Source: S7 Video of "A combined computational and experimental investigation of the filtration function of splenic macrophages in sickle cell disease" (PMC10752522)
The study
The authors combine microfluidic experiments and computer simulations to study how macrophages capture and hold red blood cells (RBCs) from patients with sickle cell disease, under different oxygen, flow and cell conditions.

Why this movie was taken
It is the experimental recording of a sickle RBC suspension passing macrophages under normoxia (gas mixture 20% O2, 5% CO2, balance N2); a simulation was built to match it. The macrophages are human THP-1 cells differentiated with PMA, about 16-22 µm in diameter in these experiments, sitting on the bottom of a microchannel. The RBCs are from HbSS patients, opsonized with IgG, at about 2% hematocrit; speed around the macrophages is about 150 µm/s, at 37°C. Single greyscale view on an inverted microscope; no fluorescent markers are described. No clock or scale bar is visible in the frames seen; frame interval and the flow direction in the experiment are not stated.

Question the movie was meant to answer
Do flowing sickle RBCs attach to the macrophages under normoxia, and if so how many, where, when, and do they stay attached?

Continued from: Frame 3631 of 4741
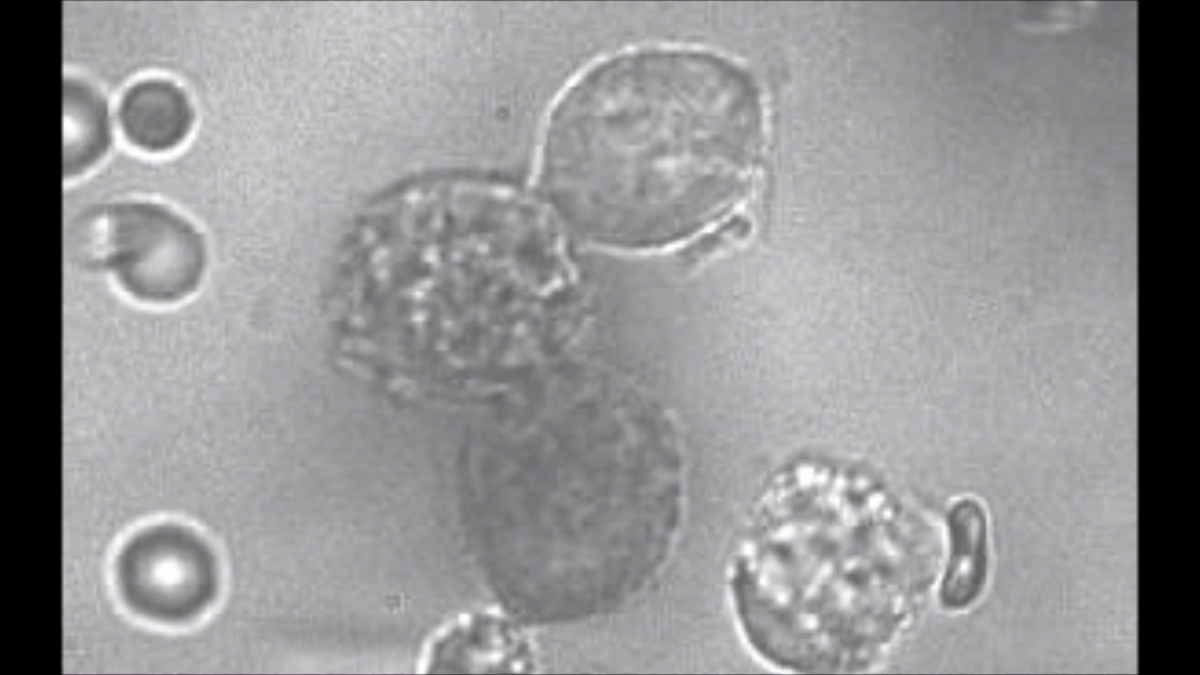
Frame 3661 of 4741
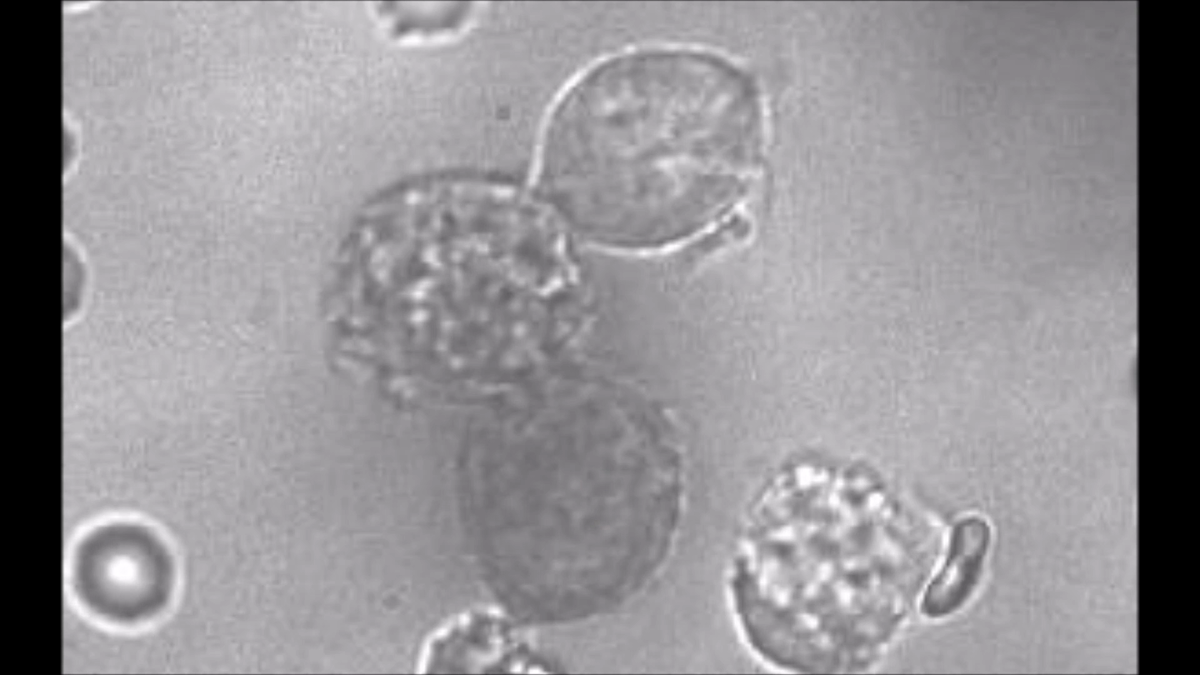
The separate macrophage still detains the tip RBC, but flow is starting to swing the cell around it. The RBC pivots: its lower end swings downstream toward the macrophage's flank while its upper end stays upstream, so the cell tilts and slips slightly along the protrusion. Its centre shifts by only a small fraction of an RBC diameter, while free neighbours advance by roughly a third to a full diameter. The stable pose reported earlier was therefore temporary.

Off-centre drag probably tips the cell out of the stagnation zone. Fcγ receptor–IgG bonds near the tip could act as a hinge, but an unbonded cell pushed against an obstacle could also pivot and slide like this. The test of adhesion is now beginning, because flow along the flank will tend to pull the cell away.

The RBC keeps its narrow, edge-on profile, so it is turning without obvious deformation. Free cells again advance in shared, uneven steps set by frame timing, but the tilt accumulates across the whole interval, so the turning is real. Confirmed retained RBCs remain zero.

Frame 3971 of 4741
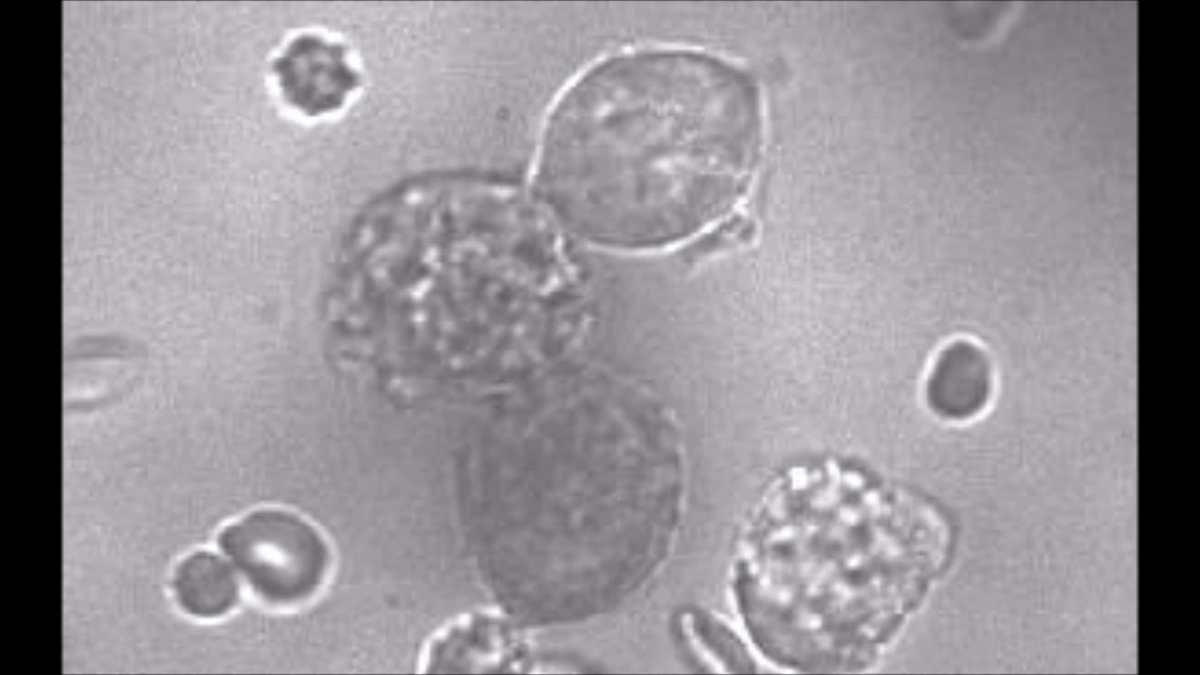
The separate macrophage slows two RBCs in succession but keeps neither. The tip RBC slips off the protrusion and down the flank, and any Fcγ receptor–IgG hinge there has failed. While it is still on the lower flank, a broad, rounded RBC meets the tip, turns edge-on, then tilts and slides along the same path. This repeat suggests that flow and the macrophage's shape largely set the route. Each is in contact for roughly 200 frames, far longer than free neighbours take to pass, so brief bonds or friction may add to the delay.

The first cell comes out from beneath the macrophage, passes the small rounded cell together with a small, round RBC and is now in open fluid, where it has opened into a smooth, broad face. The elongated RBC now beside the macrophage's downstream side is probably the second cell, carried around beneath it.

The protrusion remains after the flank clears and has broadened into a smooth, granule-poor lobe, confirming that it belongs to the macrophage. It is perhaps an actin-driven ruffle, but it has not enclosed either RBC. A spiky RBC in open fluid again shows mixed shapes under normoxia. Confirmed retained RBCs remain zero.

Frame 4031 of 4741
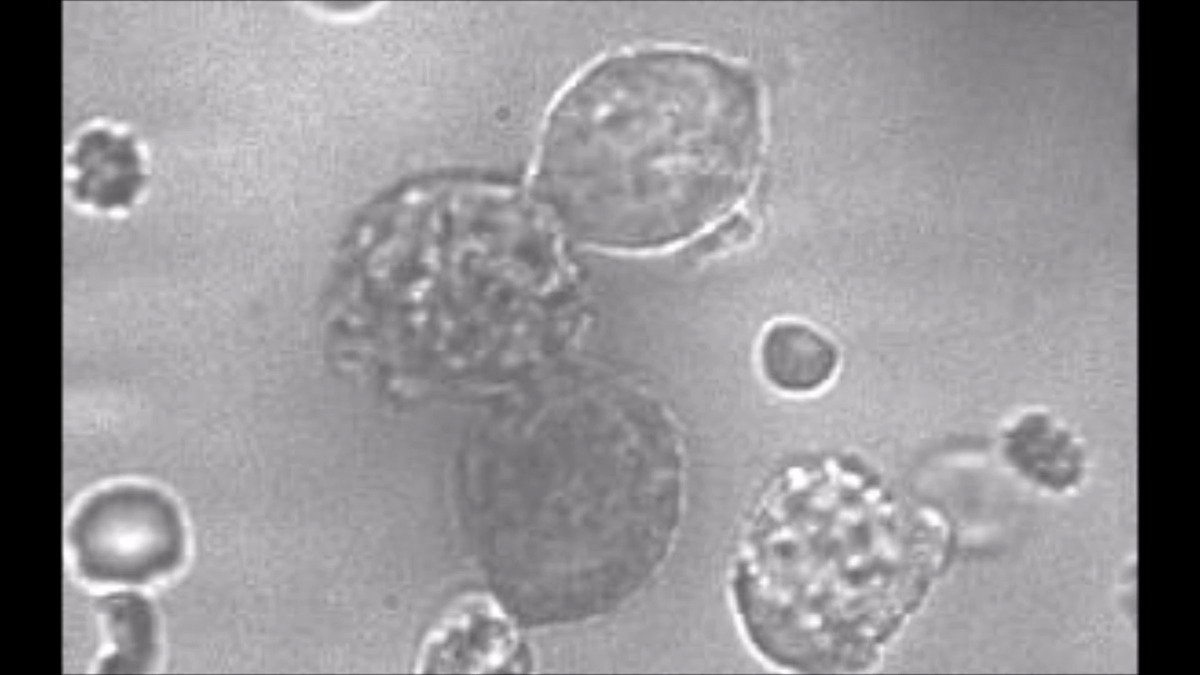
The separate macrophage fails its clearest adhesion test yet. The elongated RBC beside its downstream side turns from edge-on to a pale, broad face, detaches and drifts to the small rounded cell, where it overlaps the edge before disappearing from view. Whatever Fcγ receptor–IgG bonds slowed it did not outlast drag, and its change of profile is probably rotation once freed rather than a change in stiffness.

RBCs in the open fluid show no lasting hold on one another either. A small, round cell that looked attached to a larger one pulls ahead and leaves, so that contact was transient or only overlap. The larger cell is the first RBC shed from the protrusion; it is smooth and rounded after its long contact, with no piece visibly bitten off, and it lags, consistent with shelter behind the cluster. The spiky RBC keeps its projections while its outline varies, so it is probably tumbling with a stable, crenated membrane.

A second spiky RBC now approaches the separate macrophage's lobe. The blurred RBC beside the tip appeared suddenly and is probably passing above it. Confirmed retained RBCs remain zero.

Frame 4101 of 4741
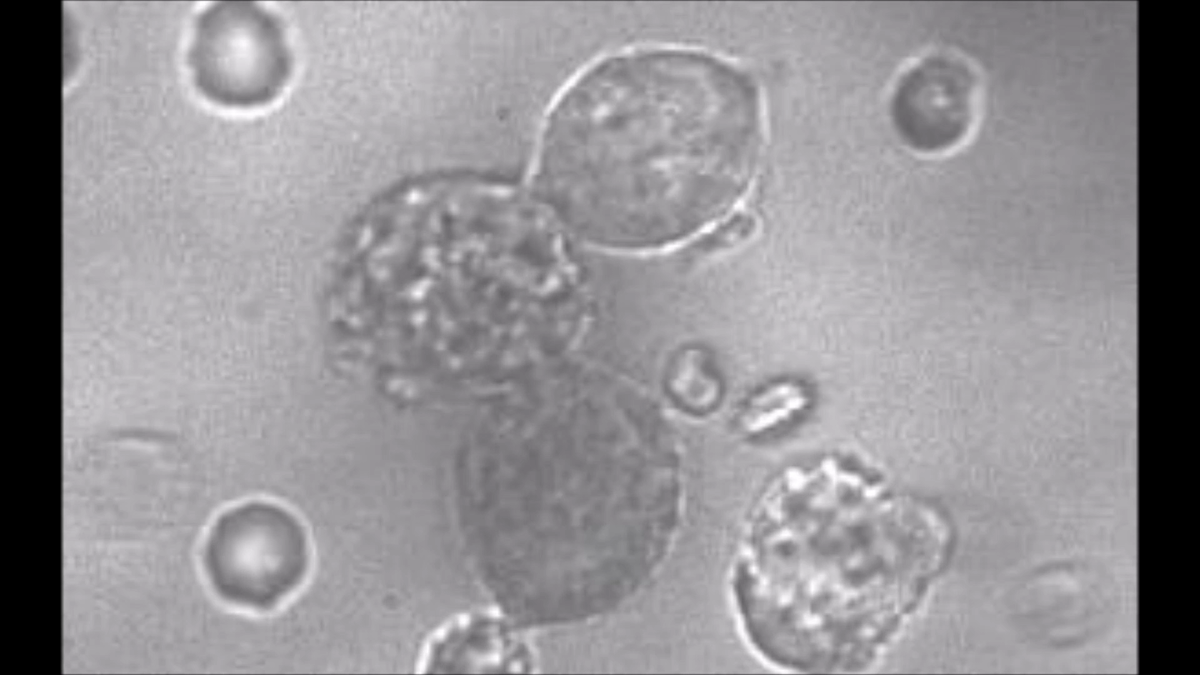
The lowest macrophage is gaining a new capture candidate, while the separate macrophage lets another RBC pass. The small, round RBC drifts to the lowest macrophage's upstream flank, turns into a narrow, two-lobed profile and now touches or nearly touches the edge. It slows gradually as it approaches while other RBCs keep pace, so the macrophage is probably damping flow ahead of itself before any Fcγ receptor–IgG bonds matter. The late slowing is shared by all free cells and says nothing about adhesion.

The spiky RBC misses the lobe and enters the gap between macrophages at steady speed. It turns into a slim, bright-streaked body, so its crenated form may be rotating or changing height. Downstream of the small rounded cell, an RBC emerges and tumbles from oval through rod and cup to a round face. It is probably the cell that vanished there earlier, and so was not captured. Confirmed retained RBCs remain zero.

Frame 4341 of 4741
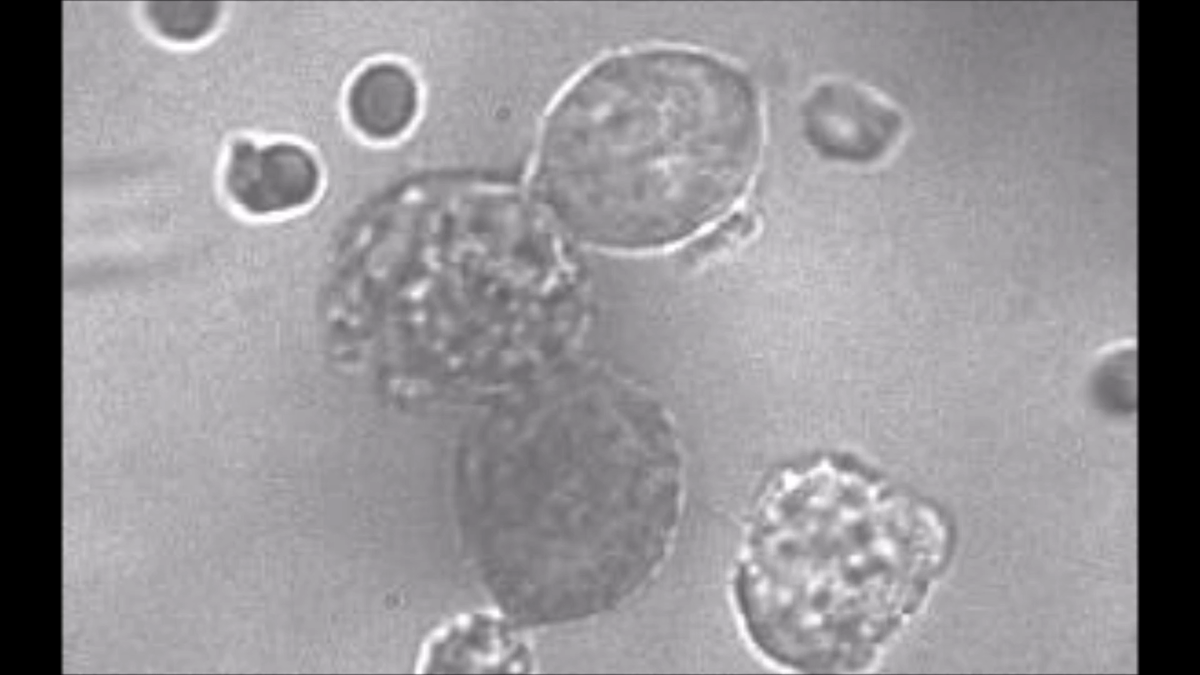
The lowest macrophage loses its capture candidate, whose escape repeats what the uppermost macrophage showed earlier. The small, round RBC creeps along the upstream side for about 80 frames, by about its own diameter. It then brightens as it rises out of focus and crosses the saddle between the granular and lowest macrophages much faster, leaving as a bright body. A pale, ring-shaped RBC seen downstream afterwards is a different cell, which followed over the saddle without stopping. Slow flow ahead of the cluster can explain the first cell's delay; any Fcγ receptor–IgG bonds were too few to survive the lift into faster flow. The slim RBC next to it turns upright at the lowest macrophage's edge and crosses far sooner, so contact time differs sharply between neighbours.

Two dark RBCs also follow one another around the uppermost macrophage and curve in behind the cluster, slowing in its wake with a visible gap. The first goes from folded to knobbed, probably a misshapen cell tumbling, though two overlapping cells are possible. The separate macrophage's lobe persists, empty. Confirmed retained RBCs remain zero.

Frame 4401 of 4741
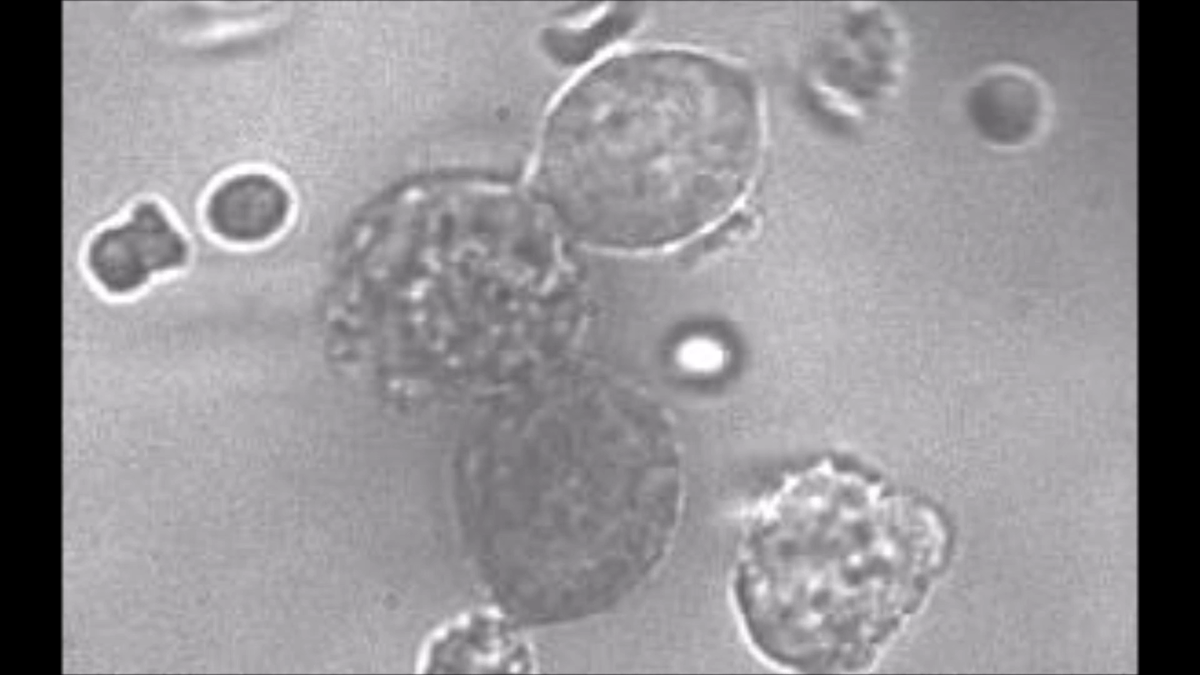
The uppermost macrophage lets another RBC skim its outer edge without stopping it. The pale RBC reaches the upstream flank, darkens and folds, then lies edge-on along the macrophage and follows its curve over the outer side. It is now leaving as a cupped body. It keeps moving at roughly two-thirds the speed of an RBC approaching through open fluid, so friction, slow flow near the surface or brief Fcγ receptor–IgG bonds may slow it, but none arrests it.

That approaching RBC changes from dark to intensely bright just upstream of the saddle between the granular and lowest macrophages. It is probably being lifted out of focus by flow diverted over the cluster, so it may cross without touching.

The two dark RBCs drift slowly together behind the cluster, still separated. The leader alternates between compact and two-lobed profiles, again fitting one misshapen cell tumbling, though two joined cells remain possible. A scalloped RBC now nears the uppermost macrophage. Confirmed retained RBCs remain zero.

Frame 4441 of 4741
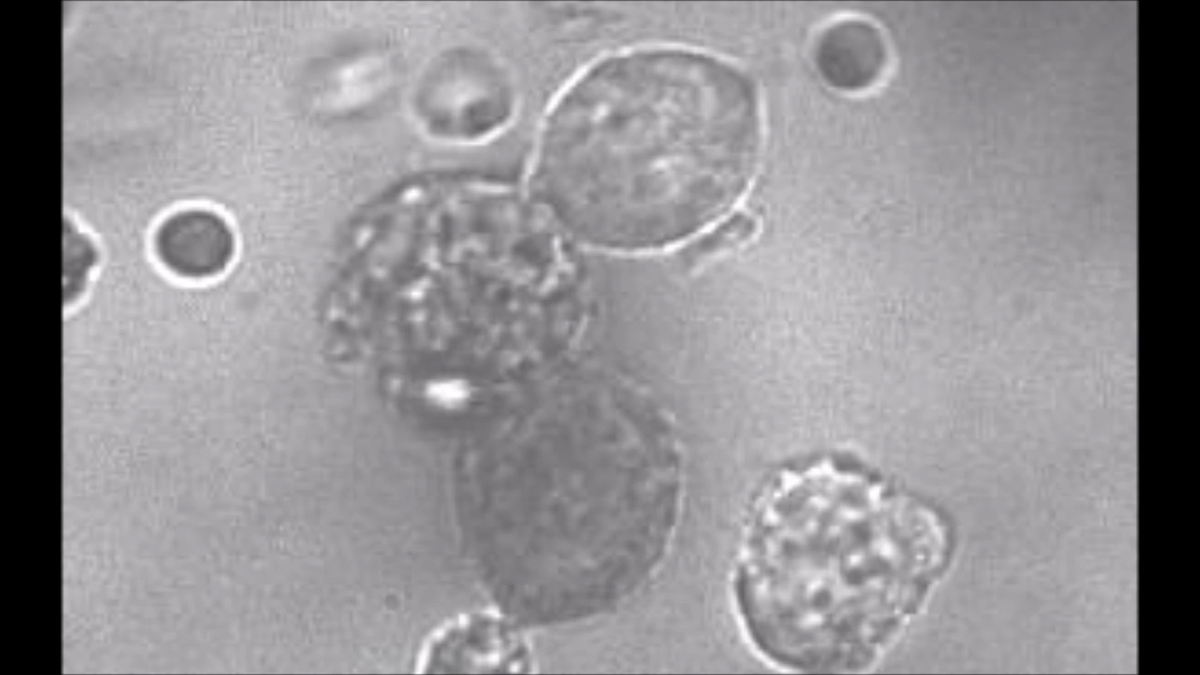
The cluster still arrests nothing, and this interval settles the bright RBC's fate. It crosses the saddle between the granular and lowest macrophages without pausing and speeds up by over half on the way, as expected if flow lifts it into a faster layer. Its bright appearance over the macrophages is therefore no sign of binding or engulfment.

The cupped RBC leaves the uppermost macrophage's flank, opens into a round face and curves in behind the cluster, so any Fcγ receptor–IgG bonds were short-lived. The "scalloped RBC" was probably two overlapping cells: a bright one pulls away and overtakes the cupped cell, while a textured one slips past near the edge of view.

In the cluster's wake, the round dark RBC drifts at about a third of the speed of one approaching upstream. The misshapen leader moves ahead and is leaving view, so the two are not attached. The approaching RBC already veers outward around the uppermost macrophage. Confirmed retained RBCs remain zero.

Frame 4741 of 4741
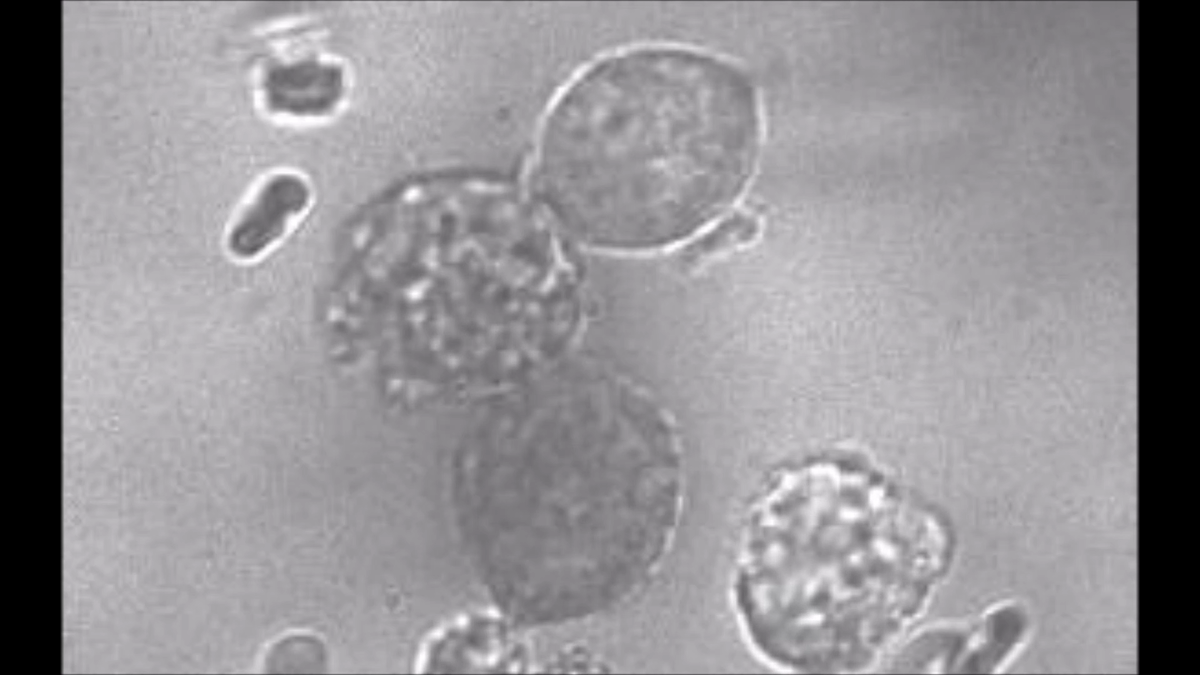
The macrophages end the recording with no confirmed capture: flow keeps delivering sickle RBCs, and each one that can be followed to an outcome moves on. The cupped RBC drifts against or close to the granular macrophage's downstream edge, then separates into open fluid. Even slow flow in the wake therefore gave any Fcγ receptor–IgG bonds too little time or number to hold it. The RBC that was veering outward rounds the uppermost macrophage, crosses the wake and leaves. A later cupped RBC touches or nearly touches the same outer edge, and an elongated one then turns through the wake, probably that cell seen edge-on.

A spiky RBC meets the separate macrophage's lower flank and slides beneath it, and a similar one next appears downstream, now beside the small rounded cell. Two more RBCs, one broad and one bent, then arrive together at that flank; both are still sliding along it at the end, so neither has stopped, though their exit is unrecorded. Contact is thus common under normoxia, while lasting retention in this field remains zero; the macrophages stay anchored and show no engulfment.

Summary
IgG-coated sickle RBCs flow past anchored THP-1 macrophages. Capture requires Fcγ receptor–IgG bonds to form during brief contact and outlast drag. Two RBCs by the uppermost macrophage at frame 1 were passing through. Upstream-facing flanks then delay a series of RBCs: one along the uppermost macrophage (about 1441-1513) that leaves as a crescent, a spiky one on the lowest (1841-1905), a dark one on the separate macrophage (2521-2600, then sliding off), a small one there for about 185 frames (2873-3057), and two on the uppermost (about 3113-3273 and 3433-3520). The separate macrophage's new protrusion then delays two more, each for roughly 200 frames (between about 3605 and 3930), and the lowest delays another (about 4105-4185). Every one of these then rises over or slides around the macrophage into open fluid. Stagnation, lift and shelter can explain much of this delay, and brief bonds may add to it. The macrophages stayed anchored, and no engulfment was seen.

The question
The movie answers for this field: sickle RBCs contact and slow at macrophages under normoxia, but none attaches lastingly, so the retained count is zero. The holds were all at upstream surfaces, and the longest lasted about 200 of 4741 frames. Two RBCs at the separate macrophage's flank at the end are still sliding, with no recorded exit. Brief bonds cannot be distinguished from stagnation. In the companion hypoxia recording, by contrast, a joined pair of sickled RBCs stays by one macrophage from the first frames to the last, and another RBC lodges partway through and remains. That is a different field, so it supports but does not prove an oxygen effect. In a similar chip, oxygenated sickle RBCs did adhere to THP-1 macrophages over 10 min of perfusion, less than under hypoxia (PMC9963977), so zero here may also reflect one short view. With no clock and no unopsonized comparison, the movie gives no attachment rate.

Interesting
1. The separate macrophage grows an upstream protrusion from about frame 3370, which broadens into a granule-poor lobe and persists to 4741. It appears about 300 frames after the second of two long RBC contacts on that flank (2521-2600 and 2873-3057). It could be an actin ruffle responding to IgG contact or flow, or a bleb. I am confident it belongs to the macrophage, but not of its cause. Imaging F-actin with uncoated RBCs and with RBC-free flow would help.

2. RBCs stall upstream, then lift over or slide around macrophages along similar routes (2873-3129, 3433-3617, 3605-4041, 4105-4241). The same cell can go from nearly still to fast once it rises, so flow and macrophage shape may limit contact time more than receptors do. I am moderately confident. Fcγ receptor blockade plus height-resolved tracking would separate bonds from flow.

3. Crescent, spiky and smooth RBCs coexist at 20% O2, and none seen is retained, including the elongated cell that lay along the uppermost macrophage before leaving as a crescent. They could include irreversibly sickled cells and echinocytes. I am confident of the variety but not of the identities, because tilt alters profiles. Density-sorted RBCs with measured IgG and deformability could test whether subtype affects contact time.

